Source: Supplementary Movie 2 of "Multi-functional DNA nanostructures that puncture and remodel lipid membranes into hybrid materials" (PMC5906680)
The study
The authors use single-molecule fluorescence microscopy to ask how synthetic DNA nanopores bind to and interact with lipid bilayers. No cells are involved. The bilayer is DOPC, resting on a polyethylene glycol cushion that separates it from the glass. The nanopore, NP-3C, is a bundle of six DNA duplexes, 9 nm high and 5 nm wide, with three cholesterol anchors.

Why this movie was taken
It compares NP-3C at two times after it was added to the membrane at 5 pM. Each NP-3C carries one Alexa Fluor 647 dye, shown as white spots on a dark background; the lipid is not labelled. Imaging is by TIRF microscopy at 53 frames per second. Left panel: directly after addition ("0 min"). Right panel: 60 min later ("60 min"). The two recordings play side by side; whether they show the same area is not stated. The printed clock runs from 0 to 9 s within each recording. Scale bar 2 µm.

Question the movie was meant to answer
How do individual nanopore spots behave in the membrane over several seconds, and is this the same or different at the two times?

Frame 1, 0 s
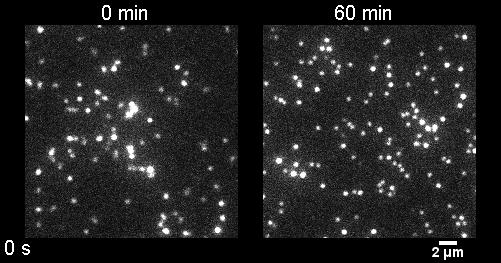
NP-3C is a hydrophilic, negatively charged bundle of DNA duplexes that holds to lipid through its three cholesterols, which bury themselves in the oily core of the DOPC bilayer. It could lie tethered on the membrane surface or insert and span it. DOPC is fluid at room temperature, so a pore held only by its anchors should drift sideways with the lipids. A spanning pore could also reach into the PEG cushion, and drag or trapping there would slow it. The movie therefore probes mobility, which bears on how the pore is bound but does not show insertion or an open channel directly.

Just after addition, pores are already on the membrane, since TIRF favours dyes near the glass and fast molecules in solution would mostly blur away. Many are dim, fuzzy or stretched, probably because they move during the roughly 19 ms exposure, while others are compact and may be slower. At 60 min the spots are more numerous and mostly round and sharp, hinting at slower pores, though a focus difference could contribute and only tracking will tell. With one dye per pore, the brightest patches at 0 min probably hold several pores, either clustered or simply too close to resolve.

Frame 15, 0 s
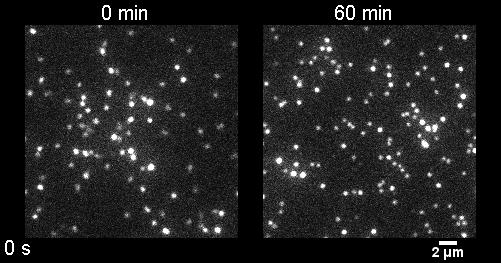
Just after addition, most NP-3C pores diffuse laterally in the DOPC, which supports their being held by cholesterol anchors in fluid lipid. Within a fraction of a second the pattern at 0 min is largely rearranged, and isolated pores wander irregularly over about a micrometre with no common direction, as expected for Brownian motion rather than flow. The brightest central patch loosens into several separate spots that drift apart, so it was mainly mobile pores passing close together rather than a stable cluster. A minority already hold their positions, so mobility is mixed from the start.

At 60 min, nearly every pore stays in place. Only a few shift, including a pair in the crowded group that rearranges, and a few spots appear or fade. The sharper spots therefore reflect slowed pores, not focus alone. Bilayer-spanning pores may have caught on the PEG or the glass, but trapping at membrane defects would look the same.

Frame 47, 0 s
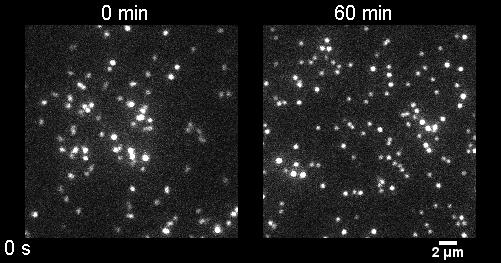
NP-3C pores just after addition keep diffusing freely, and their meetings do not hold. Near the centre, several pores converge into one bright patch, then separate within a few tenths of a second, while other groups form and dissolve nearby. This favours chance encounters over lasting association, as might be expected for negatively charged DNA bundles, though salt would screen much of that repulsion.

Within this moving population, one compact central pore and a close bright pair beside it hold position throughout as others pass. A very bright spot below them creeps all the while and ends about a micrometre from its start, so it diffuses slowly rather than sitting still and then escaping.

At 60 min, the arrangement persists almost unchanged, but a few pores still roam. One in the crowded group moves about 1 µm, so a bright patch resolves into two neighbours. A dimmer, blurred pore lower down travels over 3 µm past held pores. The DOPC there is still fluid, so holding acts on individual pores rather than freezing the whole membrane.

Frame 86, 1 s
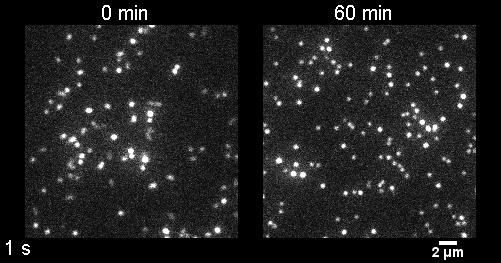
Just after addition, the NP-3C pores behave as populations of different mobility side by side, which suggests that local traps act on individual pores while the DOPC around them stays fluid. Most pores have scattered to new places in well under a second, but the central pore and the close pair beside it stay put. So does a pore just above the central crowd, and two near the lower edge. The bright spot next to the pair wanders within about 0.8 µm and ends near where it began, so it is slow rather than fixed. One pair shows the contrast: its upper member stays fixed while its partner wanders around it, from about 0.5 to nearly 2 µm away. The partner's range is no proof of confinement, since free diffusion could give similar distances in this time.

At 60 min, the held pattern persists. In the crowded group, a spot that seems lost from one place and gained in another is a single mobile pore, which walks about 3 µm from the lower part of the group to its left flank.

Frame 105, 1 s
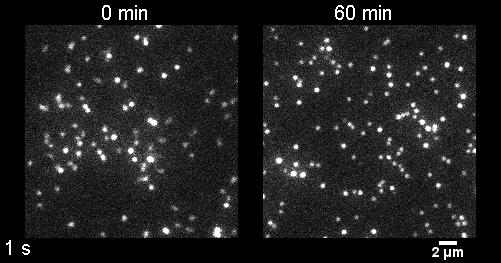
Just after addition, a held NP-3C pore can apparently move a little, so some local holding may be shallow and reversible. The lower member of the close pair beside the central pore slips about 0.5 µm away and then nearly stops again, while its partner stays put. Weak contacts with the PEG cushion or membrane defects could produce such a step. The very bright spot next to them keeps wandering slowly over about 0.8 µm.

Above this group, a second very bright, slow spot overlaps a held pore and stays within about 0.5 µm of it for most of the interval, while their joint outline repeatedly stretches and rounds up. Transient association or a shared slow patch is possible, though a slow diffuser could also linger by chance. Both slow spots are roughly three times as bright as typical free pores, so each may be a small cluster of pores moving as one.

At 60 min, most pores stay held. The mobile pore in the crowded group walks another 2.4 µm along its left flank. A held pore that it overlaps goes dark between two frames and leaves the roaming pore no brighter afterwards, so the held pore probably bleached, blinked or detached rather than being carried off.

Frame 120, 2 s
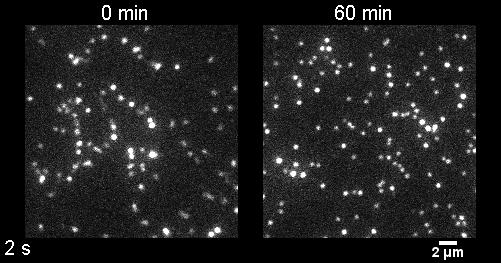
Just after addition, local slowing of NP-3C seems to act on single pores or small membrane patches while free diffusion continues around them. In about a third of a second, the central pore holds position, whereas most others scatter. The bright spot beside the close pair creeps another half micrometre or so, and the pair's lower member drifts back toward its fixed partner, which supports weak, reversible holding.

The second bright spot moves about 1 µm from the held pore above them, rejoins it and parts again. That gap is far larger than a 9 nm pore, so they are not continuously bound to each other; a shared slow patch or the spot's slow diffusion fits better. Near the lower edge, a mobile pore overlaps one of the held pores and then stands about 0.8 µm from it, leaving the held pore in place.

At 60 min, nearly all pores stay put. The roaming pore moves about 1 µm at the outer edge of the crowded group's left flank, and one previously held pore farther up begins to creep by about half a micrometre.

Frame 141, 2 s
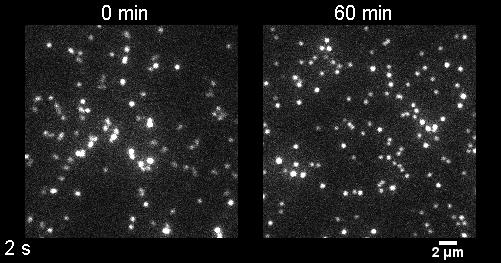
Just after addition, NP-3C's mixed mobility looks more like a graded range than two clean states, with held, creeping and freely diffusing pores close together in the same fluid DOPC. Over roughly 0.4 s, the central pore and several isolated pores above and left of it hold position, while neighbours gather into a patch left of centre and scatter again. The bright spot beside the close pair creeps another half micrometre or so, and a pore above the centre drifts about 1 µm.

The held pore above the pair still keeps its place while its bright companion wanders to just over 1 µm from it and overlaps it again. The companion may sit in a slow membrane patch, though slow diffusion alone could explain its range.

At 60 min, most pores stay held. The spot that leaves the crowded group's left flank is the pore already roaming there, which walks on by about 2 µm, so this is free diffusion and not escape from holding. A second roaming pore lower down covers about 2.5 µm. The formerly held pore farther up creeps on and settles just under 1 µm from its first position, a rarer case of a held pore shifting.

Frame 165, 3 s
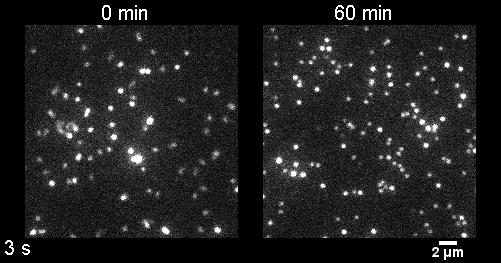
Just after addition, some slowed NP-3C pores gather locally, consistent with a sticky or viscous membrane patch that several pores share. Below the central pore, the creeping bright spot moves another 1 µm or so toward the close pair. It merges with the pair's lower member, and apparently a third pore, into one bright patch that lasts for the final 0.15 s or so. The upper member stays fixed beside them. This could be trapping or brief association, but diffraction-limited overlap cannot show contact.

The bright companion of the held pore higher up again strays about 1 µm from it and returns. Left of centre, scattering neighbours expose a compact pore that has held its place, so that patch was not wholly mobile. Farther left, freely moving pores form a loose, blurred crowd, probably by chance.

At 60 min, nearly all pores stay held. The roaming pore that left the crowded group covers almost 4 µm in under half a second, briefly brightening a held neighbour as it passes over it. It moves on at once, so a held pore does not necessarily stop one that meets it.

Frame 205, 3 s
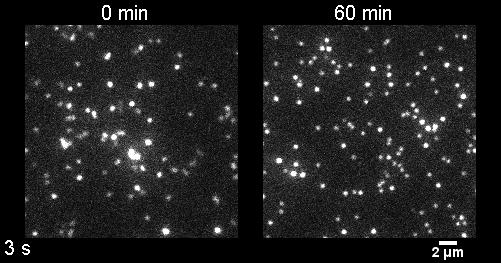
Just after addition, the slow NP-3C pores gathered below the central pore stay together for about 0.7 s, so this patch now lasts longer than most encounters. Its bright core stretches, briefly sprouts a tail as other pores pass, then resolves into neighbouring lobes within about 1 µm. Pores rearranging without leaving fit a shared slow region of membrane, such as a defect or PEG-rich spot, better than rigid aggregation, though several slow pores overlapping remains possible.

The bright companion weakens the earlier idea of a slow patch around its held neighbour: it moves about 1.5 µm away, lingers, then reaches roughly 2.5 µm, so slow diffusion is the simpler explanation. Left of centre, mobile pores line up, bunch, scatter and bunch again elsewhere, as chance meetings would. The central pore and several others remain held throughout.

At 60 min, confinement still dominates while two pores roam: one above centre wanders within about 1.5 µm, and one below centre leaves a small held group and moves about 1.6 µm. A held pore in the lower left group goes dark between two frames without a traceable replacement, as bleaching, blinking or detachment would look.

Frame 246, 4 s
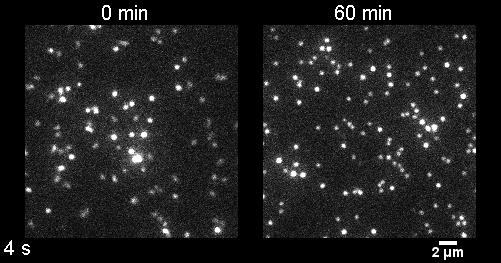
Just after addition, NP-3C pores in the slow group below the central pore remain together for another 0.7 s or so, which strengthens the case for a shared local hold over chance overlap. Passing pores briefly extend the group downward and then leave. Its bright core returns to a compact spot in the same place, with one held pore about 1 µm beside it. A sticky defect or PEG contact would retain pores this way, though association among them remains possible.

Elsewhere the graded mobility persists. Two compact pores above the centre start about 1.5 µm apart and separate to over 3 µm in steps of roughly half a micrometre, so a sharp spot can be a slow diffuser rather than a held pore. The bright companion, now above the slow group, creeps about 1 µm back in the direction of its held neighbour, while the left-hand crowd scatters as free pores would.

At 60 min, nearly all pores stay held. The roaming pore above centre wanders over about 1 µm, and the one below covers almost 4 µm, so a few pores still diffuse freely among fixed ones.

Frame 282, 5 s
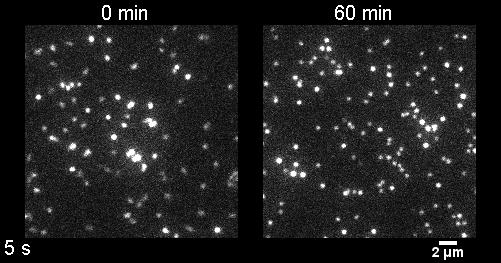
Just after addition, the NP-3C group below the central pore has now persisted for about 2 s. Its held upper pore and compact core keep their positions roughly 1 µm apart while at least one more pore fills the gap, briefly forming a lobed patch that opens again. Visitors coming and going around fixed members fit neighbouring local traps better than a rigid aggregate.

Above it, the bright companion climbs another 1.5 µm or so and overlaps its held neighbour again, about 2 s after it began to drift away. It stays overlapped for nearly half a second, then the spot stretches into two lobes. A return to the same pore could mean a second sticky patch or brief association, but a slow diffuser that never went farther than about 3 µm would also come back by chance. The central pore stays held, and most others scatter.

At 60 min, nearly all pores stay put. The spot that leaves its place above centre is the roaming pore, which walks about 2 µm and overlaps a held pore in the upper left, so that pore only appears to brighten. No capture needs to be assumed.

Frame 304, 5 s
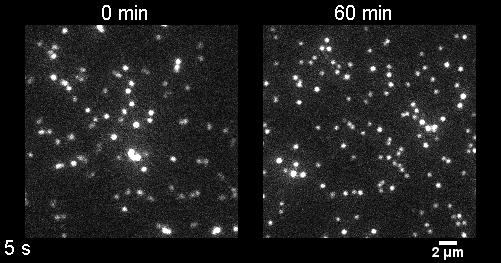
Just after addition, the creeping bright NP-3C pore and the nearly still pore it had overlapped separate, so their meeting was brief and reversible. The still pore remains where it was, while its partner slides about 2 µm away, mostly in the first half of this interval of about 0.4 s. This weakens the idea of a second sticky patch shared by both.

A similar case lies just above: a bright spot resolves to reveal one held pore, while two others move off together, staying about 1 µm apart. Their spacing is too wide for direct binding, so parallel drift by chance is simplest. The older group below the central pore persists, with visitors filling gaps and another held pore about 1.5 µm below it, consistent with several neighbouring traps.

At 60 min, nearly all pores stay held. Two bright spots, one in the upper left group and one in the short lower row, each dim as a neighbour appears 1–1.5 µm away, probably overlapping pores parting.

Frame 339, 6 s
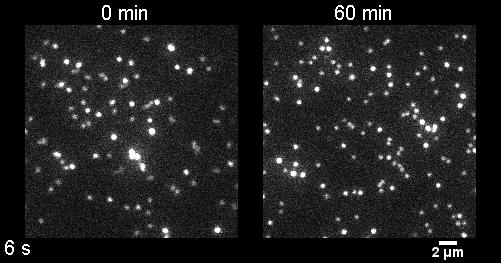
Just after addition, a held NP-3C pore does not necessarily capture others that come close, suggesting that some holding sites are small or already occupied. Over about 0.65 s, the bright spot above the slow group creeps nearly 2 µm sideways. It passes a held pore, overlaps it and mobile visitors briefly as a lobed patch, then emerges on the far side. That held pore stays put, while its original close partner drifts about 1 µm away. Site occupancy is a guess; the brief overlap need not mean contact.

The slow group below the central pore still keeps its two-lobed core, with visitors bridging toward the held pore below. In the upper left, free pores bunch and disperse within a few tenths of a second, as in chance encounters. The central pore and the held pore above it do not move.

At 60 min, nearly every pore stays held. The change in the upper left group is the roaming pore, which wanders over about 1 µm there, while the second one moves up to about 2 µm lower down. The remaining mobility belongs mainly to these two pores rather than to small shifts of held ones.

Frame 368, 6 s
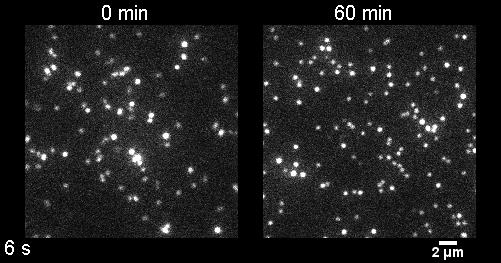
Just after addition, NP-3C pores in the slow group below the central pore seem to shift between neighbouring holding sites. Over about half a second, the lowest spot twice dims sharply as the lower end of the bright core lengthens toward it, and it brightens again after the first time. A dim pore remains at the lowest site throughout, so a second pore probably shuttles under 1 µm between this site and the core while the first stays held, although blinking beside a moving neighbour would look similar.

Above this group, the bright slow spot continues away by about 2 µm without its still neighbour, so they are not bound together. A different mobile pore then reaches that neighbour and overlaps it briefly. The central pore and the one above it stay held, while free pores above them line up, bunch and spread again, as chance encounters would.

At 60 min, nearly all pores stay held. The roaming pore near the upper group ranges over about 1.4 µm, and the one lower down moves a little over 1 µm to lie beside a held pore.

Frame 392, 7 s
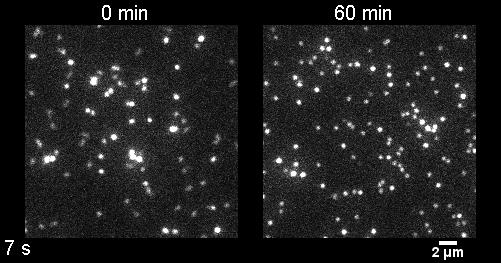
Just after addition, NP-3C pores that come close still part freely, so proximity alone neither binds nor traps them. Over about 0.45 s, the close pair to the upper right of the central pore splits: one member stays fixed while the other travels about 3.4 µm away in irregular steps, as free lateral diffusion would carry it. Farther up, two bright pores nearly touch, then separate to almost 4 µm, while the held pore beneath them does not move.

The slow group below the central pore persists. Its upper pore holds while the brighter core beside it changes shape and visitors pass, and the dim pore below also stays put, still fitting neighbouring holding sites. Free pores above it bunch, spread into a loose crowd and bunch again, so that brightening is crowding, not lasting assembly.

At 60 min, nearly every pore remains held. The upper roaming pore moves about 1.2 µm, and the lower one leaves the held pore it was lying beside and walks about 1.7 µm away. The held pore stays, so this meeting was brief and neither pore changed state.

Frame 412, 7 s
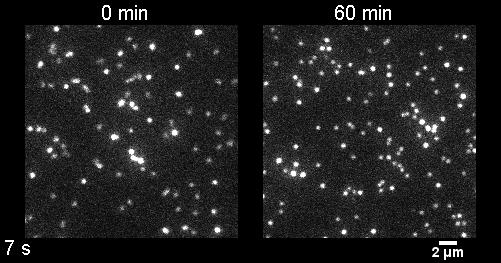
Just after addition, NP-3C crowds made of free pores fall apart, while the slow group below the central pore persists, which separates chance crowding from local holding. Over about 0.4 s, the bright patch above left of centre breaks into separate pores almost at once. The one at the lower left tightens, stretches and scatters, so neither was a stable cluster.

The slow group resolves into a chain of three neighbouring pores. Its upper and lower members and the dim pore beyond barely move, while the signal between them changes shape, again fitting adjacent holding sites better than a rigid aggregate. Above the central pore, a held pore stays put as mobile ones gather beside it in the last 0.15 s or so, too briefly to call association.

At 60 min, nearly all pores stay held. The upper roaming pore passes close to held neighbours and ends about 1 µm from its start, and the lower one moves just under 2 µm to overlap another pore in the lower row. Both keep moving like free pores, so these are encounters during free diffusion rather than hops between holding sites.

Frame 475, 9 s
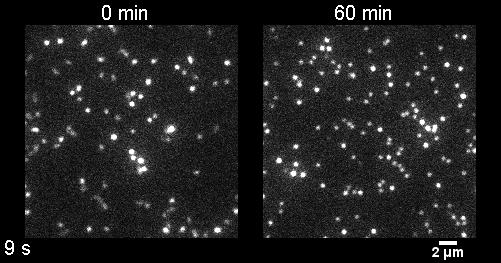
Just after addition, the slow NP-3C group below the central pore exchanges and gains members around fixed ones, the best evidence here for neighbouring holding sites in fluid DOPC. Over about 1.1 s, the middle pore of the chain jitters and comes to rest close beside the held upper pore, while the right-hand pore stays put. The dim lowest position brightens and a further spot appears beside it, then overlaps it, probably because mobile pores arrived. Shared membrane defects or PEG contacts fit this, though association remains possible.

The held pore above the central pore repeatedly gains and loses close neighbours, ending with separate ones about 1 µm away, so they are not captured. The central pore and the two near the lower edge stay fixed; most others scatter.

At 60 min, nearly all pores stay held. The two roaming pores keep wandering within about 2 µm, a faint, blurred third diffuses among fixed ones near the lower right corner, and one held pore there shifts about 0.4 µm. Held pores are thus the exception soon after addition and the rule an hour later; insertion could explain this, but mobility alone cannot prove it.

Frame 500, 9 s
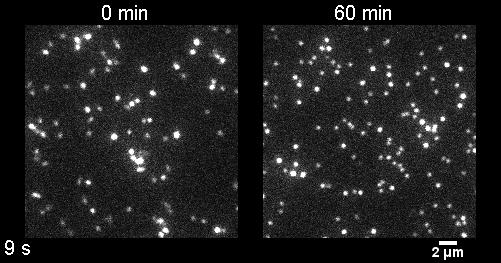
Just after addition, the held NP-3C pore above the central pore lets neighbours approach and go, so close approach alone still does not capture them. Over about 0.5 s, nearby pores crowd around it into one patch. One then leaves for about 1.6 µm away, while another lingers within about 0.6 µm for a few tenths of a second. This could be a brief association or simply slow diffusion.

In the slow group below, the upper pores hold while the lowest member's signal merges with the right-hand pore and then separates again, as if a pore shuttles between nearby sites. A compact pore farther up creeps about 1.3 µm, filling the middle of the mobility range. The central pore does not move.

At 60 min, nearly all pores stay held to the end. The upper roaming pore moves about 1.7 µm and the lower one over 2 µm, still as free as before, so they have passed among held pores for the whole recording without being stopped. The two recordings compare populations an hour apart, and no individual pore is followed from free to held across that hour.

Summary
NP-3C is a DNA pore that grips DOPC through three cholesterol anchors, so its lateral motion reports how it is held in the bilayer. Just after addition, most pores diffuse freely, at roughly 3 µm²/s: between clock 0 and 1 s the pattern is already largely rearranged, and bright crowds form and disperse as chance encounters. About a tenth of spots hold position for a second or more. The central pore, one above it and two near the lower edge keep their places at 0, 1, 4, 6 and 9 s. Other spots creep, filling the range between held and free. From about 3 s, a group below the central pore persists to the end, exchanging members around fixed ones, as neighbouring holding sites would allow. At 60 min, about 95% of spots hold for a second or more, and most for all 9 s. Two pores roam among them throughout at 2–2.5 µm²/s, close to the early rate. Catching of spanning pores on the PEG cushion or glass could cause the holding, and trapping at membrane defects remains an alternative.

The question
The behaviour differs: at 0 min most pores roam over micrometres, with a held minority; at 60 min most are held, with a small mobile remainder. The movie answers this clearly. Comparing 0, 1, 4, 6 and 9 s shows it, since the 60 min arrangement stays recognisable while the 0 min arrangement changes except at a few positions. It answers only partly what causes the change. The few pores still free at 60 min show that the bilayer they cross has not set solid. In the companion NP-1C recordings, pores with one cholesterol stay mostly mobile, with only about 14% of spots held at 60 min and 12% at 120 min. Ageing of the membrane alone therefore seems too little, and the number of anchors probably matters. Slow insertion would fit: in simulations of a similar DNA nanotube, the membrane-spanning state is separated from the unbound state by barriers to entry and exit (PMC5364398). Still, no pore is followed from free to held across the hour, the areas may differ, and neither insertion nor an open channel is visible.

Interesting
First, pores at 0 min share a small region below the central pore from about 3 to 9 s. Its upper and lowest members were held from the start, and a slow, very bright spot joined them at about 3 s. This could mean clustered membrane defects or PEG contacts, or weak pore association. I am confident of the persistence, unsure of the cause. Labelled lipid would reveal defects, and two-colour pores would test whether members move together.

Second, what looks like hopping between resting places at 60 min is mostly two pores that never rest: one crosses from the crowded group to the upper group, the other wanders along the lower row, both passing held pores without being stopped. Only a few held pores really shift, such as one that creeps about 1 µm near 2 s. These rovers may be tethered but not spanning, which is a guess. Comparing mobility with different cushion lengths or anchor numbers would test it.

Third, brightness varies although each pore carries one dye. Two slow spots at 0 min are about three times as bright as typical free pores, and one of them stays a single spot through most of the recording, so small clusters moving as one are likely. Some held spots may also contain several pores: in the companion bleaching recording, some of the brightest immobile spots lose their light in several drops. Uneven illumination could contribute here. I am confident of the brightness difference, only moderately of clustering. Counting bleaching steps of the moving spots would help.

